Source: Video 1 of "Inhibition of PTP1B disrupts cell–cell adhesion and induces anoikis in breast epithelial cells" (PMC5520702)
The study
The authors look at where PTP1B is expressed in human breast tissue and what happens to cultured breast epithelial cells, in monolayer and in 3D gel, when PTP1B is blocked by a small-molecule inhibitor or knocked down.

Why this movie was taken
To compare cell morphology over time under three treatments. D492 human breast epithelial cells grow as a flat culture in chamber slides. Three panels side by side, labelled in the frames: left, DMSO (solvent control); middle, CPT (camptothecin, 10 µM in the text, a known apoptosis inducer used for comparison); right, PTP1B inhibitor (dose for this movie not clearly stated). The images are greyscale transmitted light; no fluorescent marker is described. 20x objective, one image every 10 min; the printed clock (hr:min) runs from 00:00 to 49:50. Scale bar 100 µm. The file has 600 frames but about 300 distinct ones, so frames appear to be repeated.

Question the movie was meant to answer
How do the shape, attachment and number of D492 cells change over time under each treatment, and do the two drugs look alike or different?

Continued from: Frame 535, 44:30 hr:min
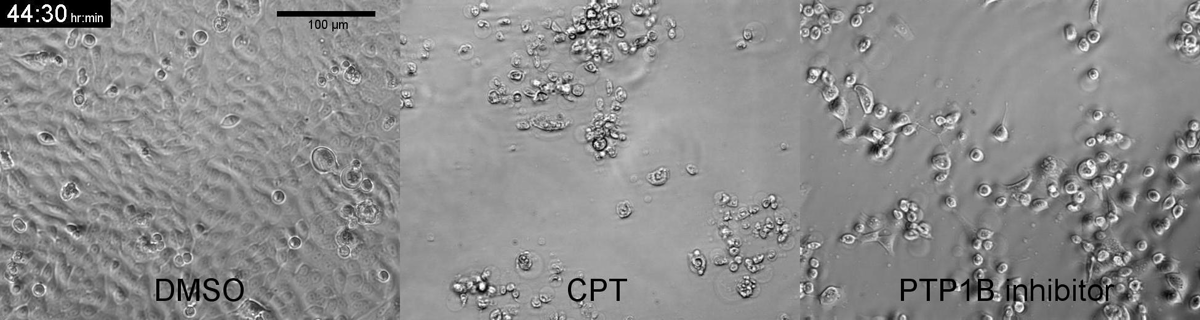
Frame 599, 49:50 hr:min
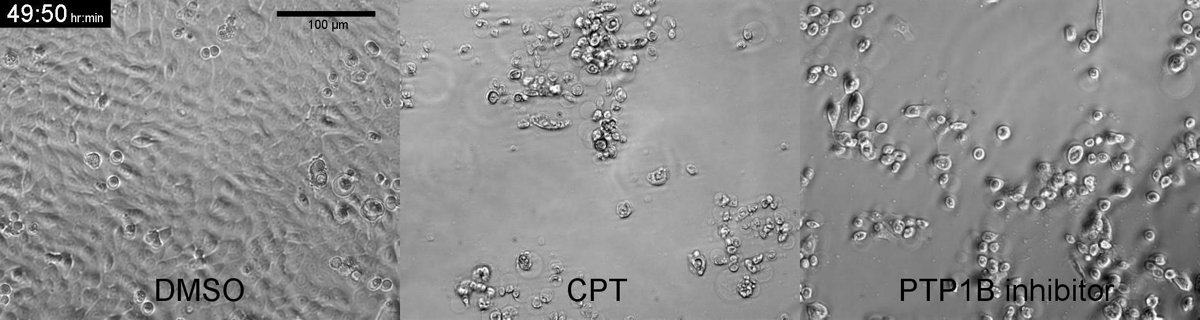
The PTP1B inhibitor culture ends as mostly rounded D492 cells, as its last tethers fail one by one. Between 45:25 and 46:15 a bridging cell inside the larger sheet pulls in its processes and blebs, and the strand it formed is lost. The lone tailed cell retracts its tail by 47:10, and the lower left island shrinks to a granular row. The large blebbed body is probably the smooth oval present from 45:10; its unchanging outline suggests cortical contraction has stopped, perhaps through swelling as the membrane fails. Killing is incomplete: a slender cell near the upper border still holds a long process.

Camptothecin-treated remnants barely move apart from further loosening of the basal heap. DMSO cells keep a closed, nearly still sheet, with doublets and scattered rounded cells.

Both drugs therefore end in detachment and probable apoptosis, and single cells look alike as they bleb and shrink. The cultures differ in pace and grouping: camptothecin produces early collapse into granular heaps, whereas the inhibitor kills scattered cells over many hours and leaves mainly separate round ones. Single fields cannot show that PTP1B loss alone is responsible.

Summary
D492 cells stay flat by balancing substrate adhesions and neighbour contacts against cortical contraction, releasing part of that grip to divide. In all three cultures, cells divided during the first hours. DMSO cells divided and streamed until their gaps closed (by about 10:00). Streaming peaked near 47 µm/h at 10:00 to 17:00 and fell to about 5 µm/h at the end, so the packed sheet jammed. Rounded cells were common around 29:00 and fewer by 38:10, while the layer stayed intact to 49:50.

Camptothecin-treated cells began to fail at about 07:00 to 09:40. Two cells stayed round for about four and six hours before cleaving, and neither pair of daughters respread. Others blebbed, shrank and later ballooned. By 13:00 the survivors formed strands and clumps, and by 26:30 granular heaps that mostly only loosened afterwards. Replication damage leading to apoptosis probably explains this.

Inhibitor-treated cells moved slowly from the start and lost continuity slowly. Chains parted from about 09:40 and single cells blebbed from about 12:00, yet many were still spread at 26:30. Blebbing and rounding then spread, and by 49:50 most cells were round.

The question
The movie answers this clearly for shape and attachment, only partly for number. Open substrate in DMSO fell from about 18% of the field to none by 09:40; under camptothecin it rose from 18% to 56% by 13:00 and then stayed level; under the inhibitor it rose from about 23% at 13:00 to 36% at 44:30. Both drugs end in rounding and lost spreading, and single cells bleb and shrink alike, but pace and grouping differ: camptothecin leaves sparse granular heaps by 26:30, the inhibitor mostly separate round cells at 49:50, with a few still elongated. In the paper's 3D movie the inhibitor colony roughens before the camptothecin one, so this order is not general. Cells were not counted, and there is no death marker or replicate, so mechanism and PTP1B specificity stay open. Every frame is new and advances the clock 5 min, although images are described as taken every 10 min, so absolute times and speeds could be off by a factor of two.

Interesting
1. Untreated cells show signs of polyploidy: a multinucleate giant cell rounded (07:25), furrowed and became one cell again (08:00 to 08:15), and another large cell cleaved into three (10:00) and became granular by 10:45. The line may contain a chromosomally unstable subpopulation. Confidence is moderate; live imaging of histone and tubulin reporters, with karyotyping, would test it.

2. Contacts loosen across the inhibitor culture before most cells die, which suggests anoikis. But a camptothecin cell (19:10) and an inhibitor cell (36:55) blebbed while still anchored, so death can start first. I am fairly sure of these two cells, unsure of the rest. Imaging a caspase reporter with E-cadherin and paxillin, with and without a caspase inhibitor, would test this; PTP1B knockdown and rescue would test specificity.

3. Over the first three hours, inhibitor-treated cells moved at about 12 µm/h, against 39 in DMSO and 34 under camptothecin. Reduced motility may be the drug's earliest visible effect, perhaps through slower adhesion turnover. Confidence is low to moderate, because each treatment has one field and no recording before the drug; replicate tracking from before addition would settle it.

